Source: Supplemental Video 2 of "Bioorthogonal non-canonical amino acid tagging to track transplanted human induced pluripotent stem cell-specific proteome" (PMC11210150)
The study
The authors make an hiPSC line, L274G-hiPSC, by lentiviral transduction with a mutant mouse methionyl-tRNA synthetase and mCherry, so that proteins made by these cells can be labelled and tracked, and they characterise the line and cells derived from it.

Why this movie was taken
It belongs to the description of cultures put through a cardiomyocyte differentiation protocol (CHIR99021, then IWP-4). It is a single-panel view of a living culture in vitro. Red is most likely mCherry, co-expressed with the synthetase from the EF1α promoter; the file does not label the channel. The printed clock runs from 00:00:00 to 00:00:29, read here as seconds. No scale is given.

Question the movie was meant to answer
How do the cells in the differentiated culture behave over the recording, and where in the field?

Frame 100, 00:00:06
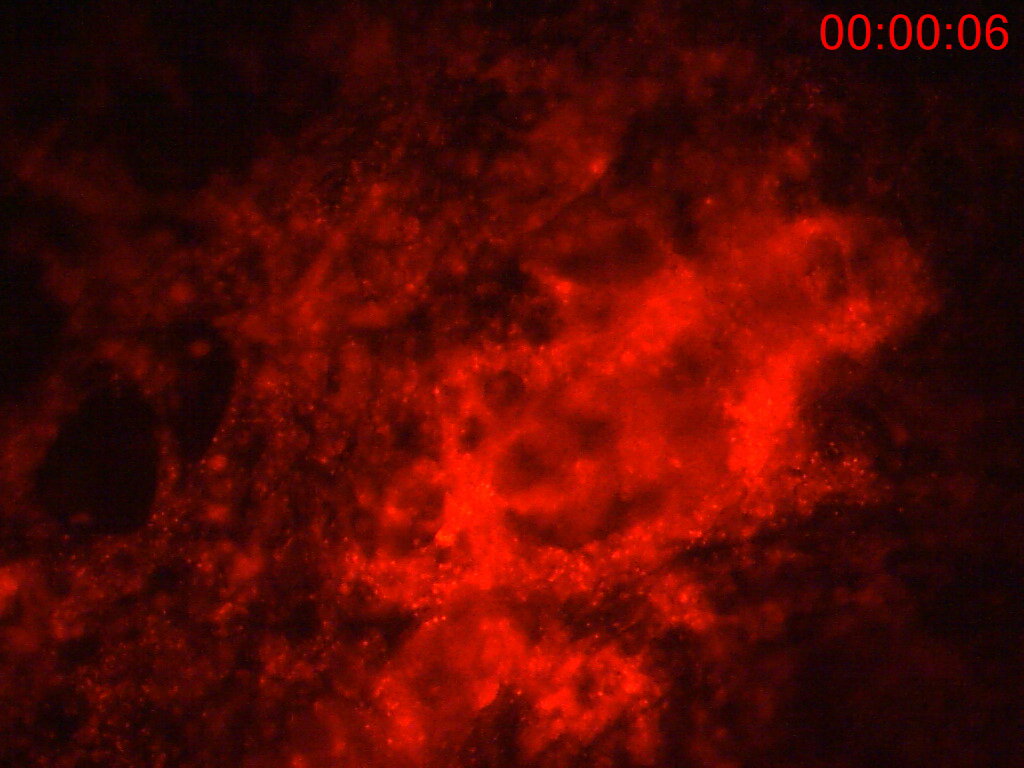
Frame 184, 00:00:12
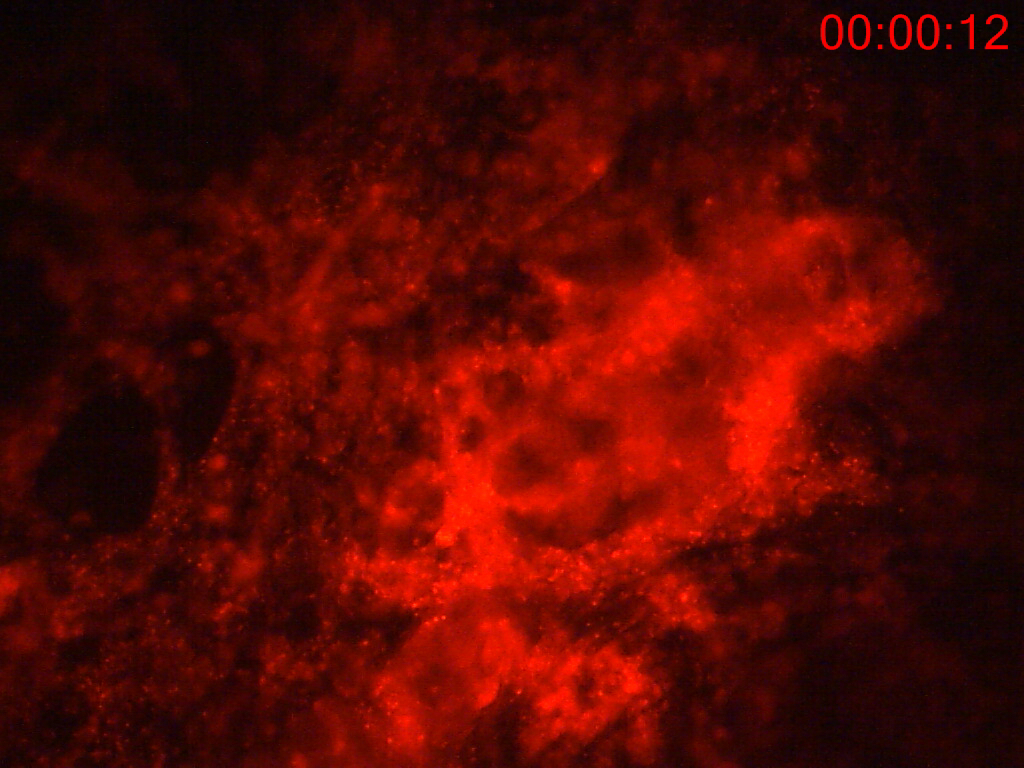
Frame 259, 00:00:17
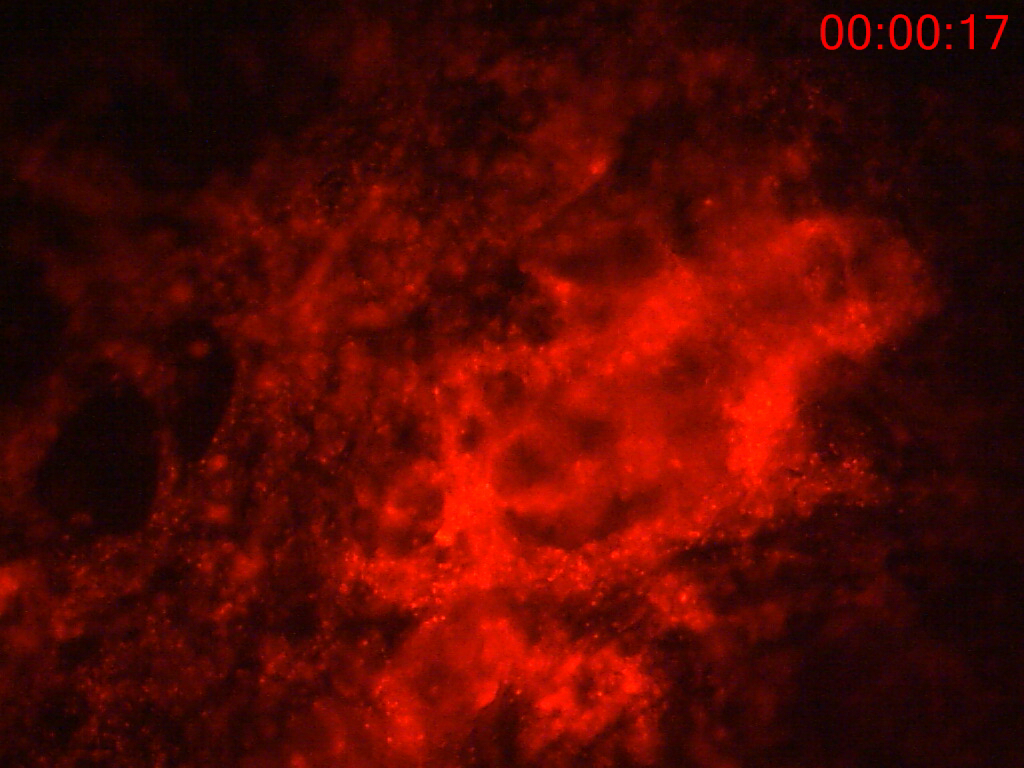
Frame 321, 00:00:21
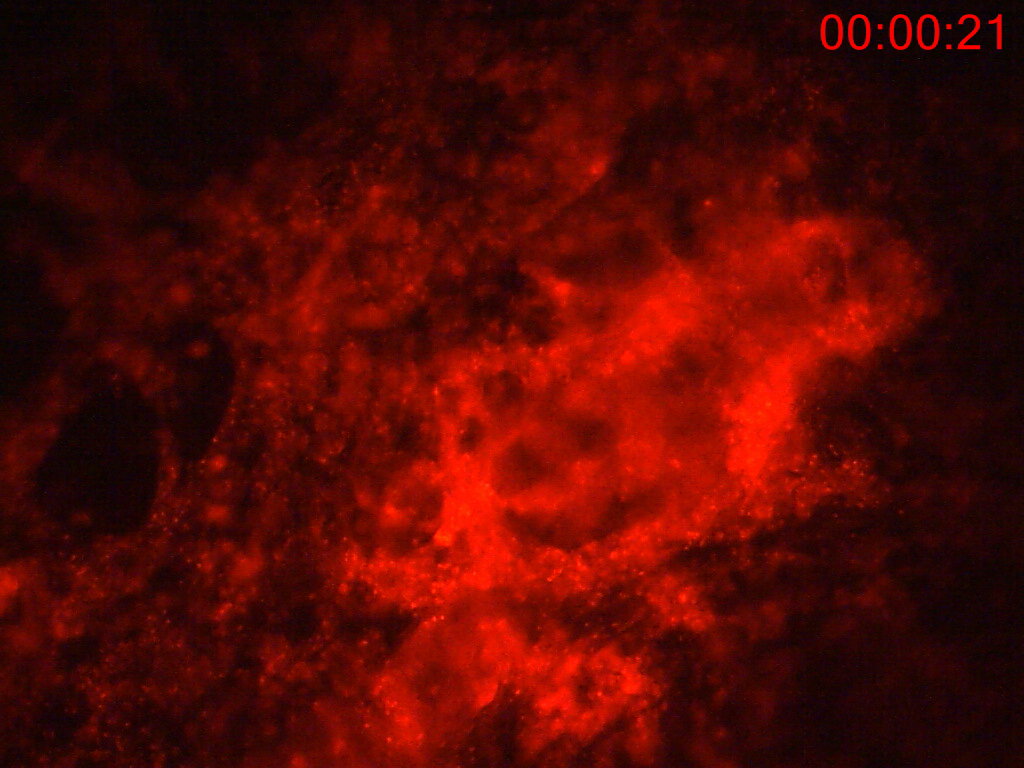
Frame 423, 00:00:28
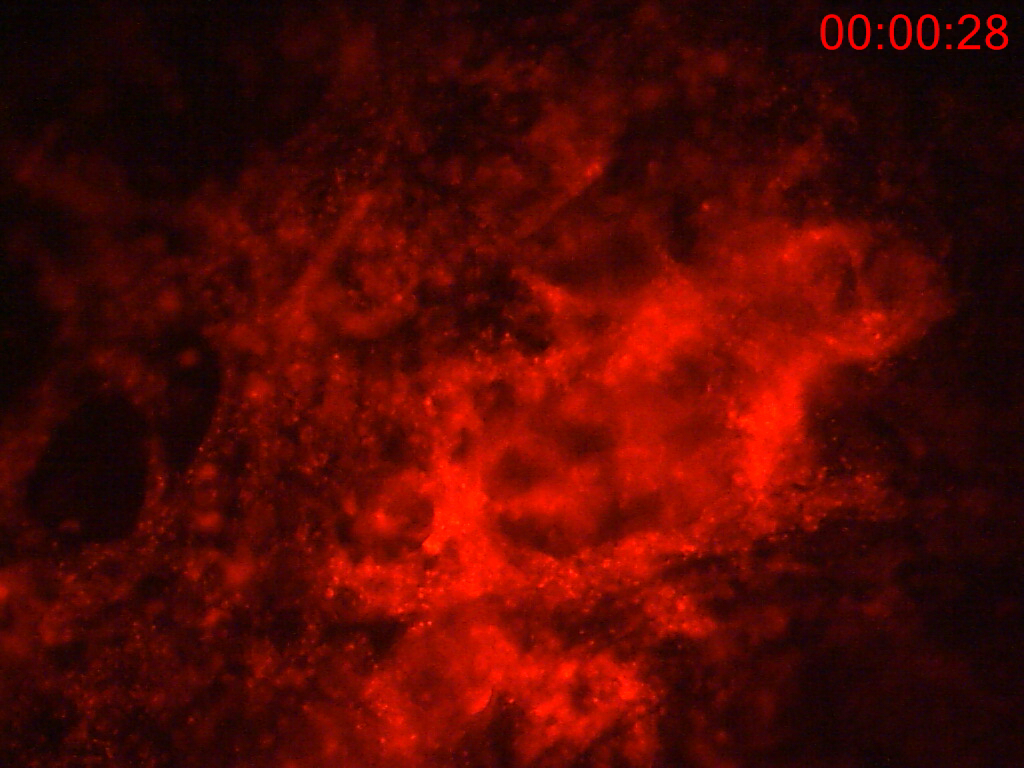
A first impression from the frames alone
Contraction crosses the field far more slowly than ordinary cardiac conduction would allow. Seen in the notes' measurements: the sheet leads the far ridge by about 0.1 s, and tissue beyond the ridge shortens about 0.3 s after the sheet, in the same order each beat. Established: conduction in confluent hiPSC cardiomyocyte sheets is usually of the order of centimetres per second or faster, so a millimetre-scale field should be activated within tens of milliseconds. No scale is given, so this comparison is conditional. Inference: conduction through the mixed tissue is unusually slow or winding (poor gap-junction coupling, non-muscle bridges), or late tissue is electrically activated early but is held stretched until its neighbours stop pulling. The delay is several frames long, so it is not a sampling artefact.

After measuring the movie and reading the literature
Heart cell contraction sweeps slowly across both cultures
In one field of lab-grown human heart cells, each of ten measured beats is a wave of shortening that starts at the lower left and takes about half a second to cross the picture; the one movie of unmodified cells shows a similar spread, and the cause was not tested.

What cannot be tested comes first: there is no voltage or calcium map and no scale, so electrical conduction and a speed in cm/s are inferred. What is seen is the delay.

Each of 10 analysed beats (of 11 detected, one field) is a travelling wave of shortening, always toward 19-22°. I measured local shortening rather than displacement, because tethered tissue moves as soon as its neighbour pulls. Half-maximum shortening comes at 0.02 s in the lower-left corner, 0.12 s in the sheet, 0.32 s at the ridge and 0.53 s beyond it; mass and ridge cannot be separated. By the moment tissue turns from stretch to shortening, sheet to ridge is 0.15 s and sheet to beyond 0.30 s. The reader's figures are right or slightly low. A synthetic simultaneous beat gives 0.03 s of spread instead of 0.48 s. Landmark tracking agrees in 8 of 10 pairs. A plane explains only half the variance in onset, on the 42% of points that were reproducible.

Apparent speed is about 1,900 px/s. Control hiPSC-CM monolayers conduct at 9-11 cm/s; reaching even 2 cm/s here would need 10 µm pixels, making what look like single rounded cells about 250 µm wide. Slow is therefore a fair inference, perhaps 1-2 mm/s.

The cause is open. Relaxation follows onset (rho 0.63; quartile means 0.91 to 1.27 s), as delayed activation predicts. Speed seems lower after shorter intervals, but with 9 beats and a confound with time. Against a purely electrical delay, late regions are first stretched about 4%, peak relaxation has another direction (82°), half-relaxation is compressed among the right-hand regions, and the corner and sheet re-lengthen early. I favour slow conduction plus mechanical delay (65%); a mechanical delay with near-simultaneous activation stays at 23%. Electrode and motion recording has shown that contraction order in such sheets need not match electrical order.

The wild-type movie (1 of 1) shows a similar outward spread over 6 beats: 0.31 s, about 1,600 px/s, r=0.95, against 0.04 s in its one-beat control. Its strains are only 1-3% and 30 of 70 blocks were usable, and a stricter analysis kept 3% of points. This weakly argues that the delay is not peculiar to the engineered line.

Fig. 4, the text passages and Additional file 3 use the videos only to show contraction. The delay is real and unreported there, and an expected kind of behaviour in immature or mixed cultures. A scale bar and voltage imaging with contraction blocked would settle it.

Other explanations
(a) Near-simultaneous electrical activation, with the far tissue held stretched or with variable excitation-contraction intervals: about 23%. For: 4% pre-stretch, compressed relaxation among the right-hand regions, and PMC7511828, where contraction order did not match electrical order. Against: turning points themselves spread by 0.15-0.30 s, relaxation correlates with onset, similar spread in wild type. Not excluded.
(b) Stretch by leading cells triggers the next cells: about 5%. Pre-stretch is present, but a passively tethered neighbour would show it too; untested.
(c) Artefact of sampling, flow smoothing, drift or focus: under 3%. Synthetic control, landmark tracking (8 of 10 pairs) and 10 beats argue against it.
(d) Ordinary velocity in a very large field: about 3%, from the cell-size argument.
(e) Playback slower than real time: low; the clock agrees with 15 fps, but not excluded.

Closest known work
PMC7511828 (passages read), nearest: field potentials and motion vectors recorded together in hiPSC-CM sheets; excitation propagated unidirectionally, contraction began at multiple sites with variable excitation-contraction intervals, relaxation moved from centre to periphery. Same: order of contraction and relaxation from motion. Differs: there spontaneous contraction was not one ordered wave; here it is, without an electrical record. What is left as new is only the ordered delay of about 0.5 s in these two movies.
PMC7844414 (passages read): control hiPSC-CM monolayers conduct at 11.4 cm/s at 0.5 Hz and 9.1 cm/s at 1 Hz; supports the reader's benchmark and slowing with rate. Paced, voltage dye.
PMC7031392 (passages read): conduction restitution and travelling waves in hiPSC-CM rings, mainly a model; motion not measured.
PMC10487143 (passages only): review of optical mapping; no velocity retrieved.
PMC5081362, PMC10920281, PMC7113375 (abstracts only): non-myocyte coupling alters or slows conduction.

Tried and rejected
Sampling or duplicated frames: none identical, delays many frames long. Flow smearing: rejected by synthetic simultaneous contractions. Peculiarity to the engineered line: not supported, since wild type spreads similarly (1 movie). Stricter per-pixel analysis of wild type kept 3% of points; 96-px blocks were then used. Landmark exceptions: p4-p5 1.06 s, p11-p12 0.36 s, p8-p10 poor tracking. A claim that late tissue always contracts for less time was dropped: median duration by onset quartile is 0.83, 0.85, 0.87, 0.75 s, so only the latest quartile is shorter, and the early sheet region stays short only about 0.37 s. The far bottom-right block has no measurable shortening. Displacement onset was not used, because tethered tissue moves at once. Eight of the nine searches and a check gave no exact match; they cover titles and abstracts only.

